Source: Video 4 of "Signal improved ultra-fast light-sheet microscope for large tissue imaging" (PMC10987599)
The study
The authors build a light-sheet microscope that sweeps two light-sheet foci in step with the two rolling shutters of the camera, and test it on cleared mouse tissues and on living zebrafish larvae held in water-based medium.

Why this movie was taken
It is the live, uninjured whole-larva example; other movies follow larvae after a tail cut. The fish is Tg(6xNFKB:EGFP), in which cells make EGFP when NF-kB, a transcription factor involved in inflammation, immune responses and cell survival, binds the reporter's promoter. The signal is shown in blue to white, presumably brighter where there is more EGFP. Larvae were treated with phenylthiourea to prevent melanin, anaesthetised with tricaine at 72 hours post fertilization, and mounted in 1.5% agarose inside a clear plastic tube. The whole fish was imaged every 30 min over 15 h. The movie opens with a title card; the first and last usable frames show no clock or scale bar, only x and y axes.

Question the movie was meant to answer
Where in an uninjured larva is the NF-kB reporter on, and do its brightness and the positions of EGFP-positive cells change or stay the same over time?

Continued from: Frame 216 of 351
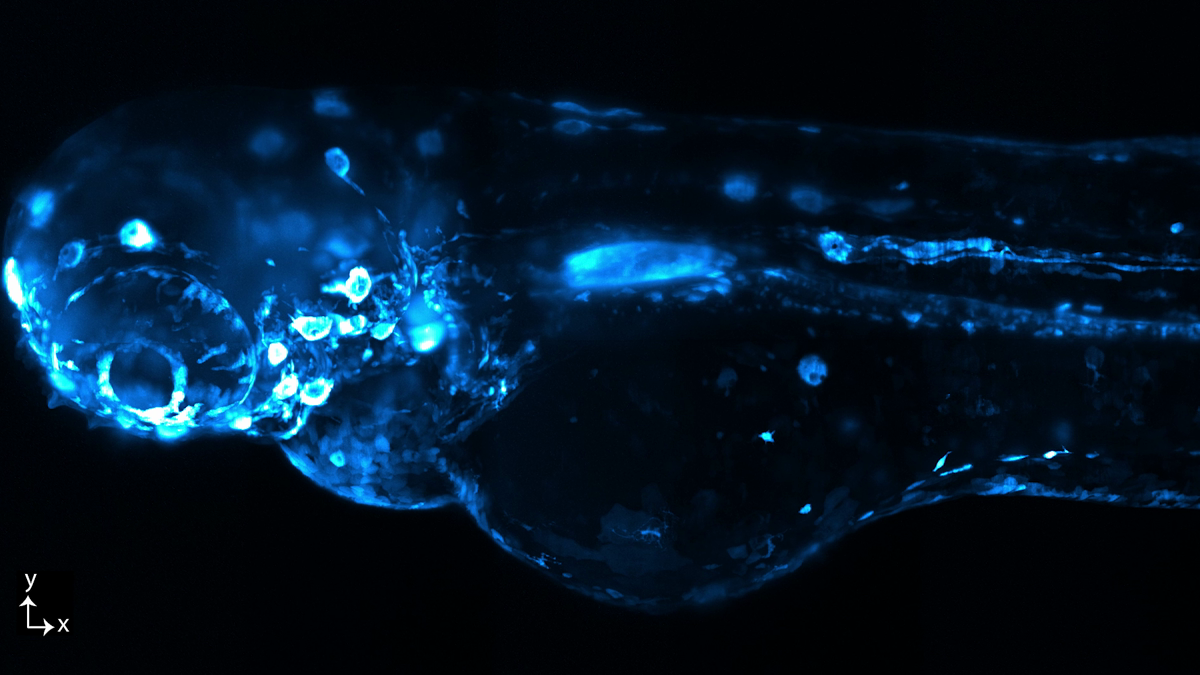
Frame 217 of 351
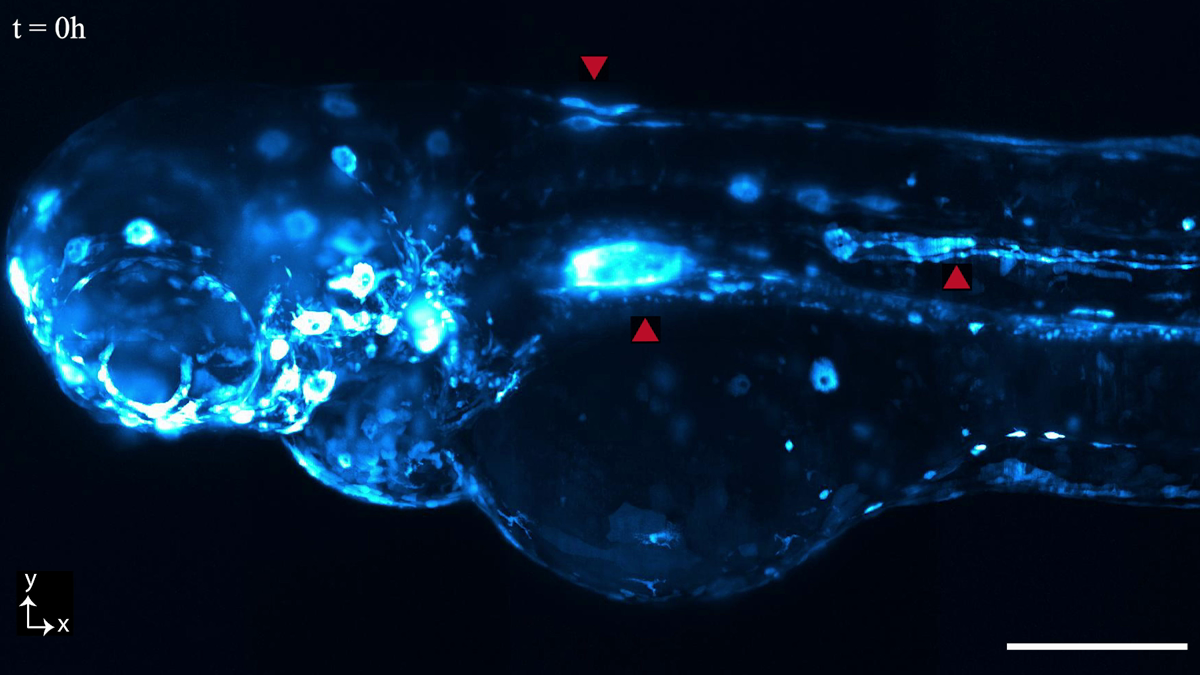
The clock returns to 0 h, so this closer view sets the larva's starting state against the late one just shown, at nearly matching magnification. By the late time point the swim bladder is about 30% longer. Its rear end lies well behind the starting position while its front has shifted little, and its EGFP is dimmer and streaked. Before inflation, which in other work begins at about 4.5 days (PMC2820434), this organ elongates by growth. Spreading epithelium would dilute EGFP this way, although falling NF-kB activity and some bleaching may contribute.

Head and flank neuromasts keep their order, as anchored organs should. The thick cord behind the first flank neuromast is shorter at 0 h than at the late time point, so cells at its rear have advanced or been added. The lobed yolk body is here an oval with a dark centre in almost the same place, so a fixed, neuromast-like cluster is more likely than a crawling cell. The faint epithelial patch low on the yolk also persists.

Most spindle cells near the extension, and the compact yolk cell, lie within a small drift of the same places at the two ends, so they are not travelling. The exceptions are a rounded cell where a tilted spindle later lies, and branched cells at the underside and front margin of the yolk that are not in those places late. These may be mobile leukocytes. Without intermediate frames they cannot be matched individually, and migration to the head remains unproven.

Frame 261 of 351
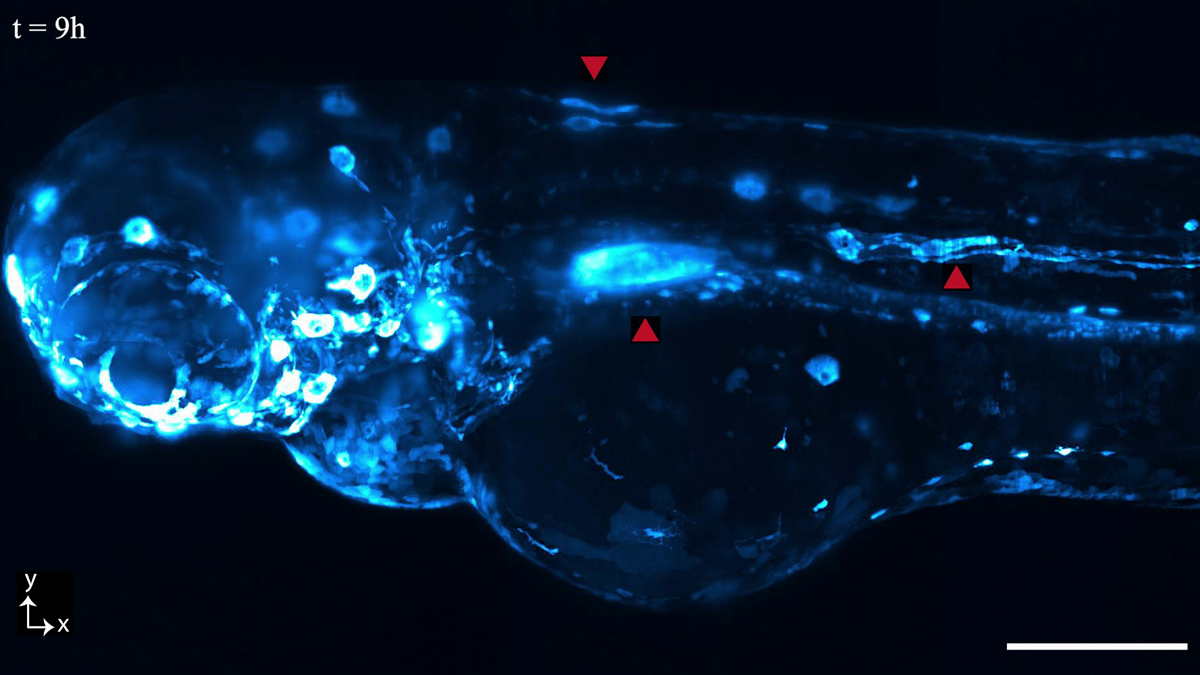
The larva's branched EGFP-positive yolk cells now look like crawling macrophages. One can probably be followed from the underside of the yolk at 0 h to the flat epithelial patch by 4 h. It reaches upward by 7 h and lies slender at mid-yolk by 9 h. Another climbs the front of the yolk until 3 h, then is lost; a third near that margin shortens, branches and shifts back and forth. Other small branched cells come and go where the yolk meets the heart region. Such wandering, with constant extension and retraction, suggests actin-driven surveillance between skin and yolk. The structure with fine branches on the patch has a bright body and stays fixed, so it is a different kind of cell or a resting one. None of these tracks can be followed into the brain. Behind the eye, a rod-shaped cell visible to 4 h is gone by 6 h and a compact one brightens beside it, a short local change at most.

The small compact yolk cell sprouts processes almost in place, so macrophages may switch between probing and travelling. The putative swim bladder lengthens by about 15% while its EGFP dims, consistent with growth and dilution. Neuromasts stay anchored, but the rear tip of the thick flank cord creeps tailward beside a fixed thin strand, as a slowly migrating second primordium or a growing interneuromast stretch would.

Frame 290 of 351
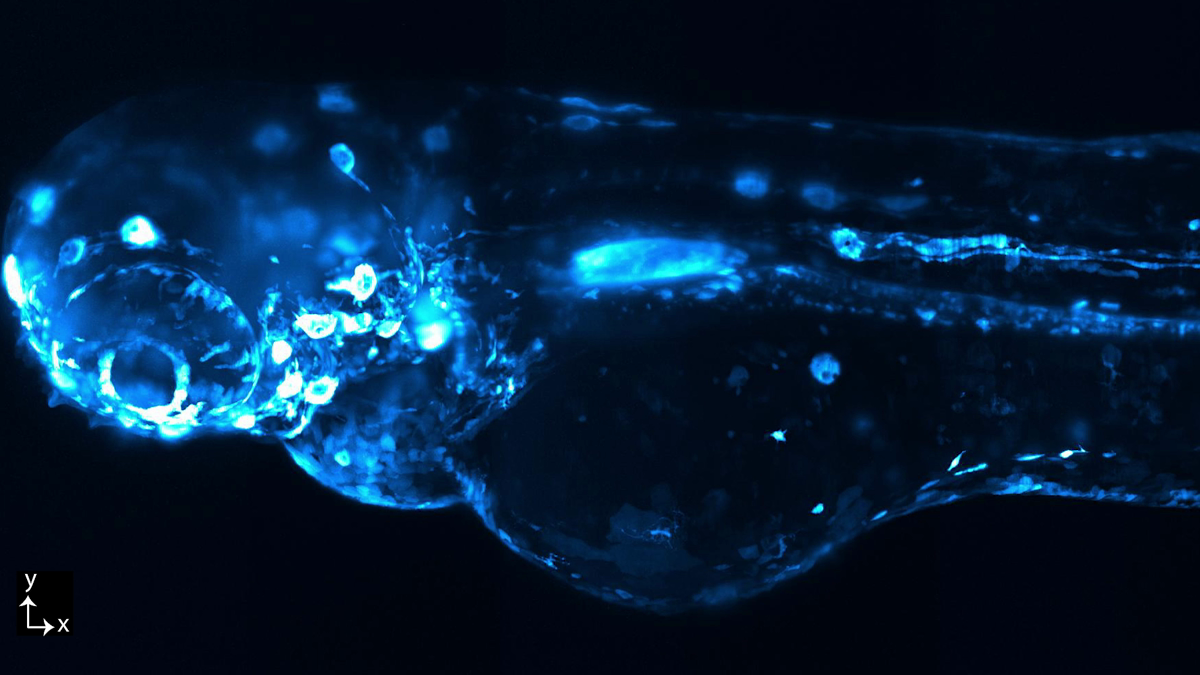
The larva ends the interval with its NF-kB pattern intact, while leukocyte-like cells rearrange and two organs lengthen. The macrophage-like cell at mid-yolk does not stop at 9 h: by 10 h it has bunched up and climbed farther toward the back. From 11 to 13 h only a faint shape remains near the roof of the yolk, and a small branched cell at 14 h may or may not be the same one. Its path leads up the yolk, under the swim bladder, rather than into the head. The mid-yolk compact cell retracts its long process into a star shape almost in place. The rear branched cell below it folds into a more compact loop. A rounded cell where the yolk meets its extension elongates into a tilted spindle by 11 h and stays so. Small cells still change at the junction with the heart region, but none can be followed to the brain, and the compact cell behind the eye stays put. The claimed yolk-to-head migration remains unsupported.

The putative swim bladder lengthens by roughly another 15%, favouring steady epithelial growth or spreading. Neuromasts hold position, and the one above the eye brightens, perhaps through more reporter expression or a change in tilt. The flank cord's rear tip advances a little farther tailward. The ring around the lens abruptly looks complete in the last, clockless image, but an image join had cut across it before, so this is not evidence of new NF-kB activation.

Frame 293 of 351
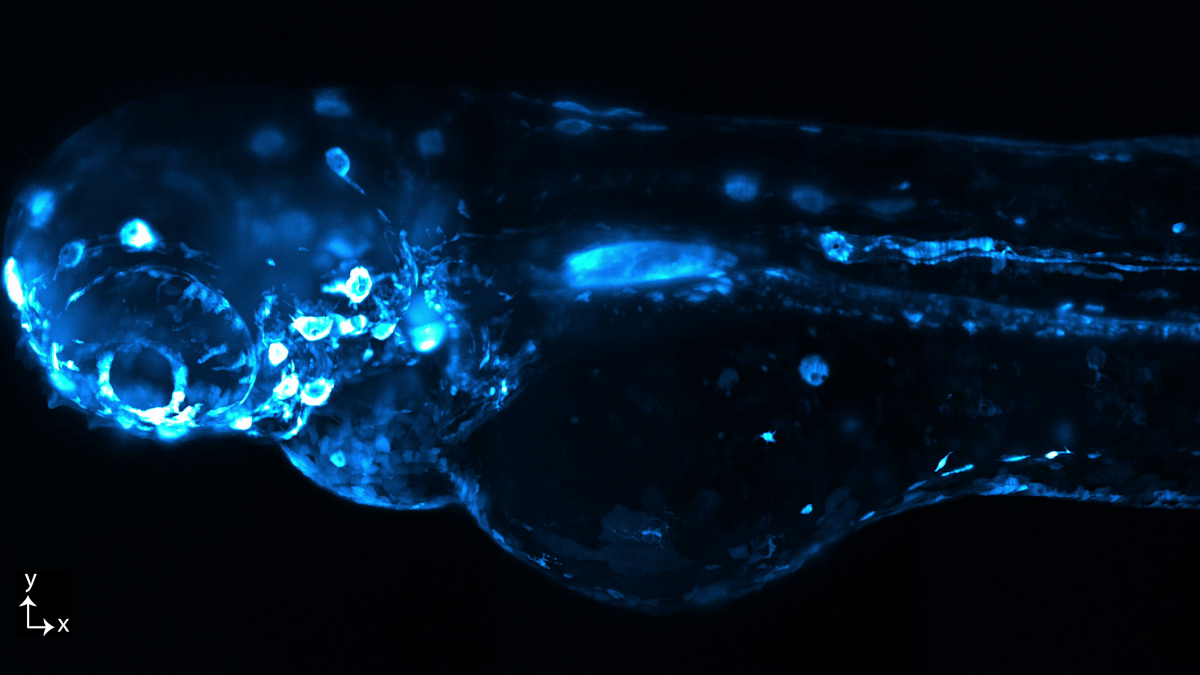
The larva shows no biological change here. The first flank neuromast, swim bladder, star-shaped yolk cell and tilted spindle cell all draw toward the snout by the same 1% or so and keep their shapes, as a slight reduction in magnification of apparently one time point would produce. Neither leukocyte crawling nor migration to the head is tested.

EGFP appears weaker throughout the body only at the end, but the empty surroundings darken in the same step. A shared fall in NF-kB activity could not do that, and EGFP persists too long to drop so abruptly, so this is a display change. The dimmer view still shows strongly expressing ringed organs behind the eye beside a patchwork of weaker, flat cells over the heart. That supports stable tissue differences in NF-kB use, although how much reflects promoter activity rather than EGFP retention remains unknown.

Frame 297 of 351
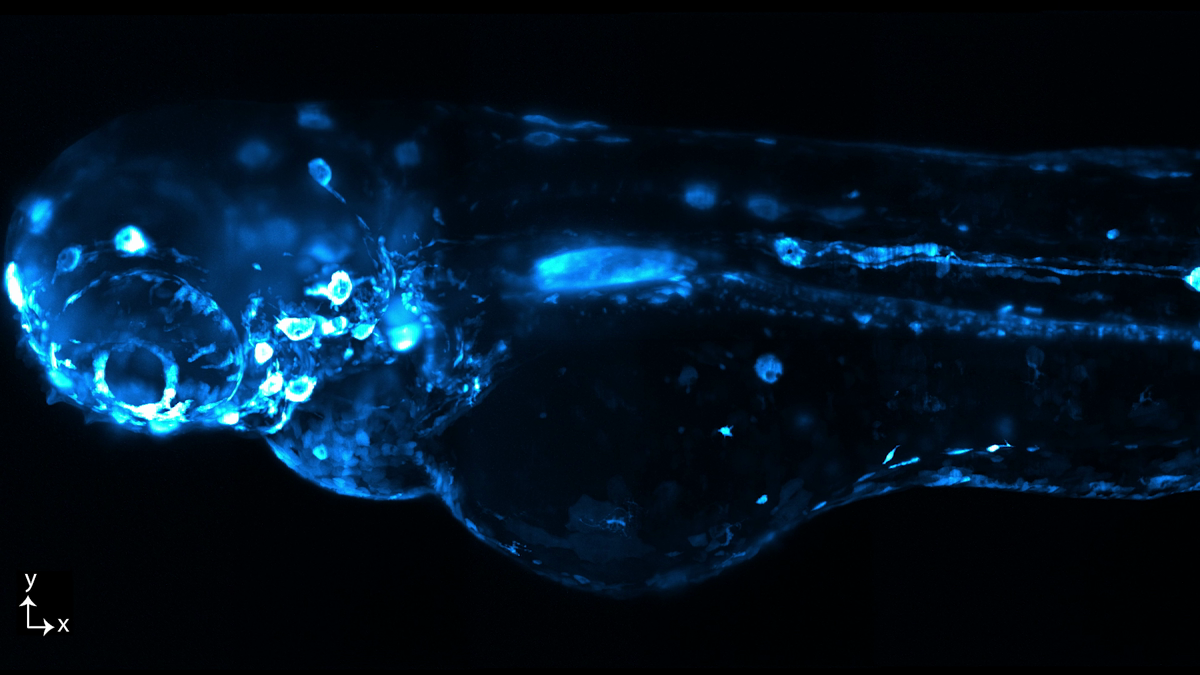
The larva shows no biological change here. The first flank neuromast, swim bladder, star-shaped yolk cell and tilted spindle cell all draw toward the snout by the same 6% or so and keep their shapes, as reduced magnification of apparently one time point would produce. The yolk cells' unchanged outlines therefore say nothing about whether they are still probing, and migration to the head remains untested.

The second bright flank neuromast comes back into view with the thin interneuromast strand running to it, so it is not a newly NF-kB-active organ. Seen together, the two organs show strong EGFP while the strand thins between them, as sparse interneuromast cells would. The thicker cord behind the first organ carries fine, regular cross-bands, which could be adjoining cells or scan striping. Its earlier tailward lengthening shows a growing or moving cell group whichever explains the bands, but they cannot be used to count its cells.

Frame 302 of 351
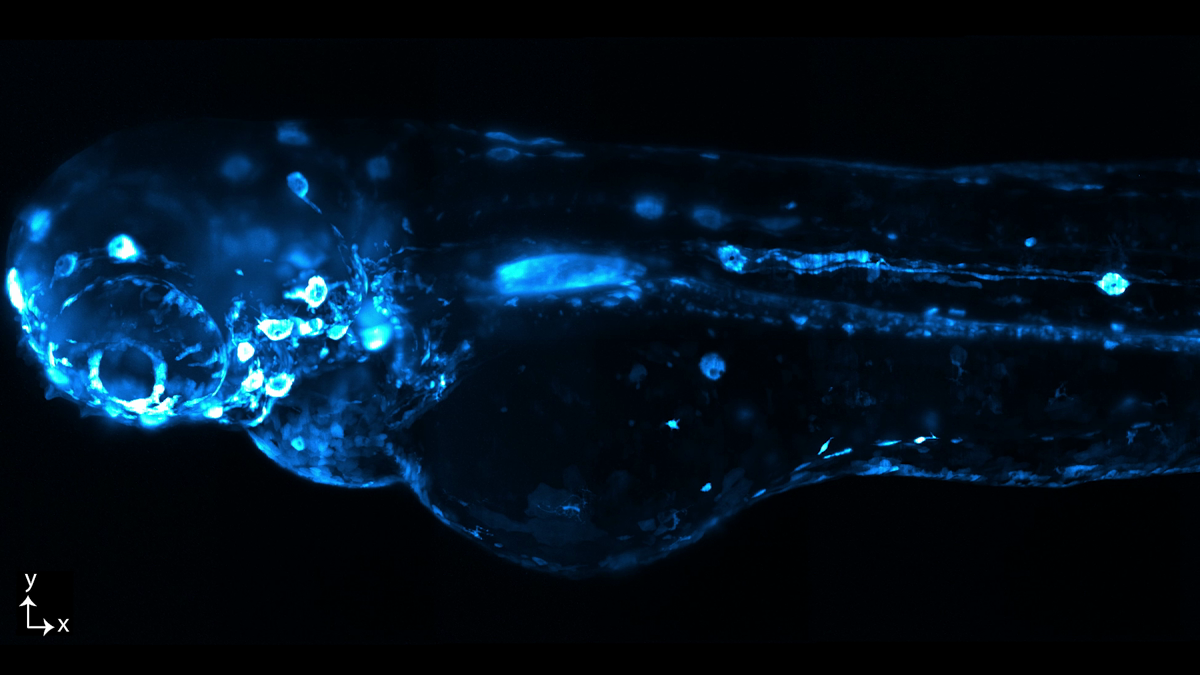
The larva shows no biological change here. The first flank neuromast, swim bladder, star-shaped yolk cell and tilted spindle cell all draw toward the snout by the same 7% or so and keep their shapes, as further reduction in magnification of apparently one time point would produce. Migration from yolk to head remains untested.

The second flank neuromast is now wholly in view and looks brighter and more evenly filled than the first, which has a dark central spot. In zebrafish generally, the migrating primordium deposits neuromasts from head toward tail, so the second is probably the younger; its stronger EGFP might reflect maturation, but tilt, depth or display saturation could do the same. A faint strand continues tailward beyond it, supporting a chain of interneuromast cells rather than a strand that ends there. The blurred oval clusters above the swim bladder and over the head may be neuromasts on the far side, still NF-kB-reporter positive but seen through tissue.

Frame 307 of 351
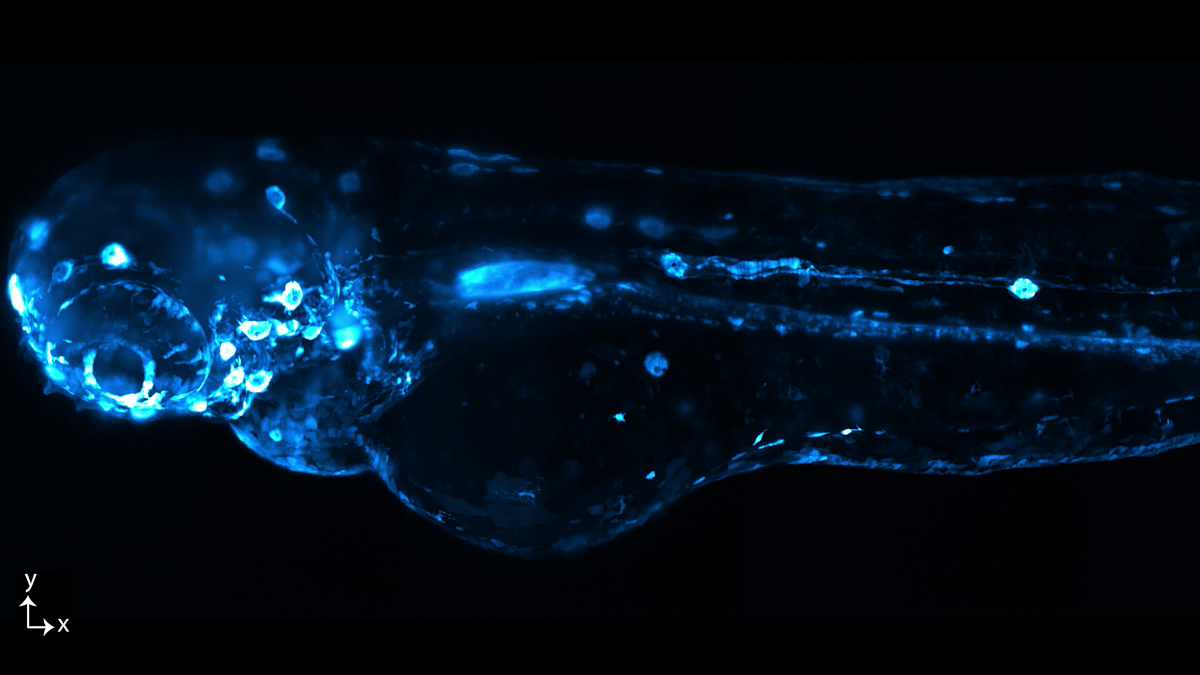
The larva shows no biological change here. Both flank neuromasts, the swim bladder and the star-shaped yolk cell draw toward the snout by the same 8% or so and keep their shapes, as further reduction in magnification of apparently one time point would produce. Leukocyte crawling and migration to the head remain untested.

More of the trunk now comes into view, and the strand runs on well past the second neuromast and brightens slightly near the edge of the field, which further supports a continuing interneuromast chain. Below it, the granular tract above the yolk extension also continues tailward, with small brighter clumps along its borders. That fits a long epithelial tube, gut or pronephric duct, with uneven NF-kB reporter expression among its cells, but the clumps could equally be skin ionocytes or leukocytes lying over it. Faint branched cells beside the yolk extension could be macrophages, though without movement their identity is a guess.

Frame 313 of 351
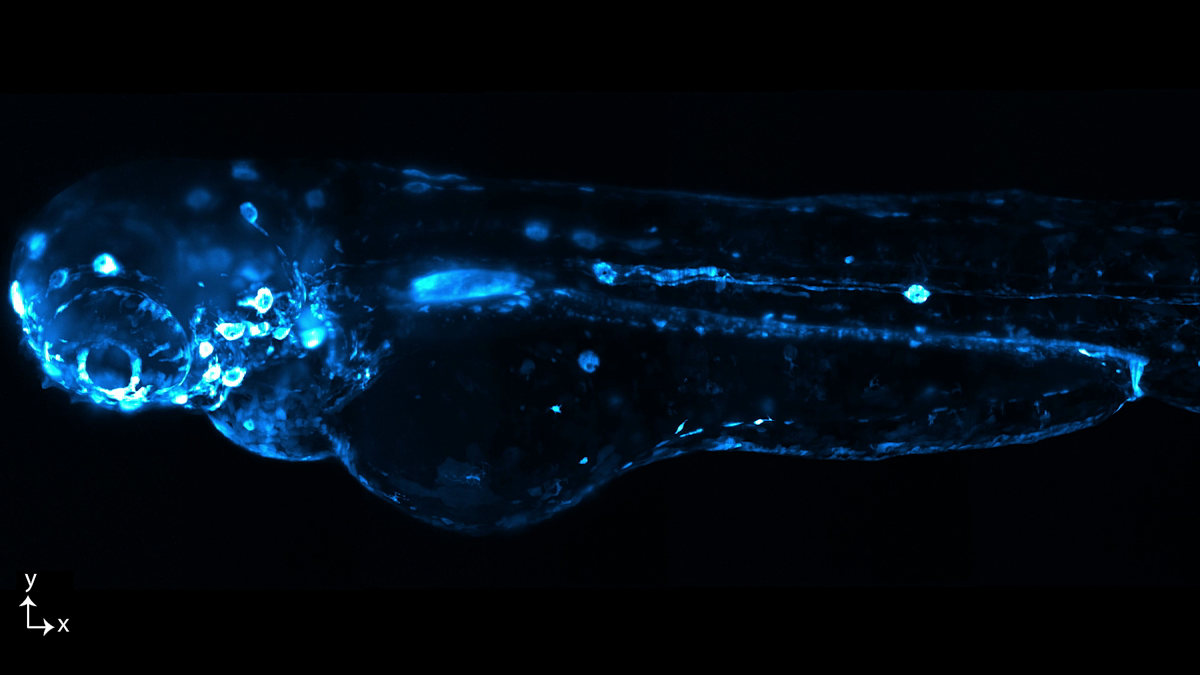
The larva shows no biological change here. Both flank neuromasts, the swim bladder and the star-shaped yolk cell draw toward the snout by the same 10% or so and keep their shapes, as further reduction in magnification of apparently one time point would produce. Migration to the head remains untested.

The vent returns to view still strongly EGFP-positive, as it was at 0 h, so its NF-kB reporter expression persists rather than newly switching on. The granular tract above the yolk extension now runs without an obvious break to a bright downward bend that widens at the body edge. That strengthens the tube reading, but gut and pronephric ducts both end here, so the route alone cannot separate them. The epithelium at the bend is much brighter than the tract ahead of it. Cells at this opening may receive stronger microbial or mechanical signals, or may need NF-kB for survival as the outlet remodels; close packing of the folded epithelium could also add brightness.

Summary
NF-kB leaves the cytoplasm for the nucleus when its inhibitor IkB is destroyed, and here drives EGFP. Because EGFP persists for hours, it records past as well as current activity. At 0 h the uninjured larva already carried a tissue pattern: strong signal around the eye, jaw and gill region, in probable neuromasts, the putative swim bladder and the vent, with less in a gut or pronephric tract and skin. Through the last time point, about 15 h, the neuromasts held their order and signal. The putative swim bladder lengthened by about 30%, mostly rearward, and dimmed, consistent with growth diluting EGFP. A thick lateral-line cord behind the first flank neuromast crept tailward. Over the yolk, branched, macrophage-like cells wandered: one probably moved from the underside at 0 h to mid-yolk by 9 h and higher still by 10 h before fading from view, while a compact cell extended and retracted processes almost in place. No body-wide rise appeared, arguing against strong systemic inflammation. The later enlargement and reduction added detail but no elapsed time.

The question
The movie answers this partly. It shows clearly where the reporter is on: frame 81 gives the starting pattern, and frames 125 and 181 show that it largely persists. Most positive structures stay put, including most spindle cells near the yolk extension, while some yolk cells move or reshape (frames 217, 261 and 290). Brightness is less certain: the swim bladder dims and a neuromast above the eye brightens, but bleaching, saturation and a late display change prevent a reliable measure of NF-kB activity. The title card's yolk-to-head migration of likely microglia is not demonstrated. Cells climb the yolk, and small branched cells change where it meets the heart region, but I could follow none into the brain. The hourly sampling may have missed some, and the reporter does not identify lineage. Frames 191–216 and 293–313 cannot test movement.

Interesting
First, the putative swim bladder grows by about a third in length while its EGFP dims by about a quarter on the display scale; its summed signal falls much less. That favours dilution of old EGFP by spreading epithelium, although saturation at the start limits the comparison and NF-kB may also be switching off. A short-lived reporter with a constant red fluorophore and a membrane marker would separate these.

Second, several probable neuromasts form rings with darker centres. Elsewhere this kind of reporter marks neuromast mantle cells, where NF-kB helps maintain the stem-cell reserve (PMC12190914), and the rings fit that. The cord's rear tip advances by about a sixth of its distance from the first flank neuromast, beside a thinner fixed strand, as a second primordium passing over first-line interneuromast cells might (PMC9285731). Confidence is moderate. Mantle, hair-cell and primordium markers, with imaging for another day to see whether new neuromasts are deposited, would test it.

Third, neighbouring cells over the heart differ sharply in EGFP, while a weak patch persists low on the yolk. This could reflect local activation, clonal history or transgene silencing. The mosaic is clear, its cause unknown. Clonal labelling, p65 localisation and an independent reporter line could distinguish these.

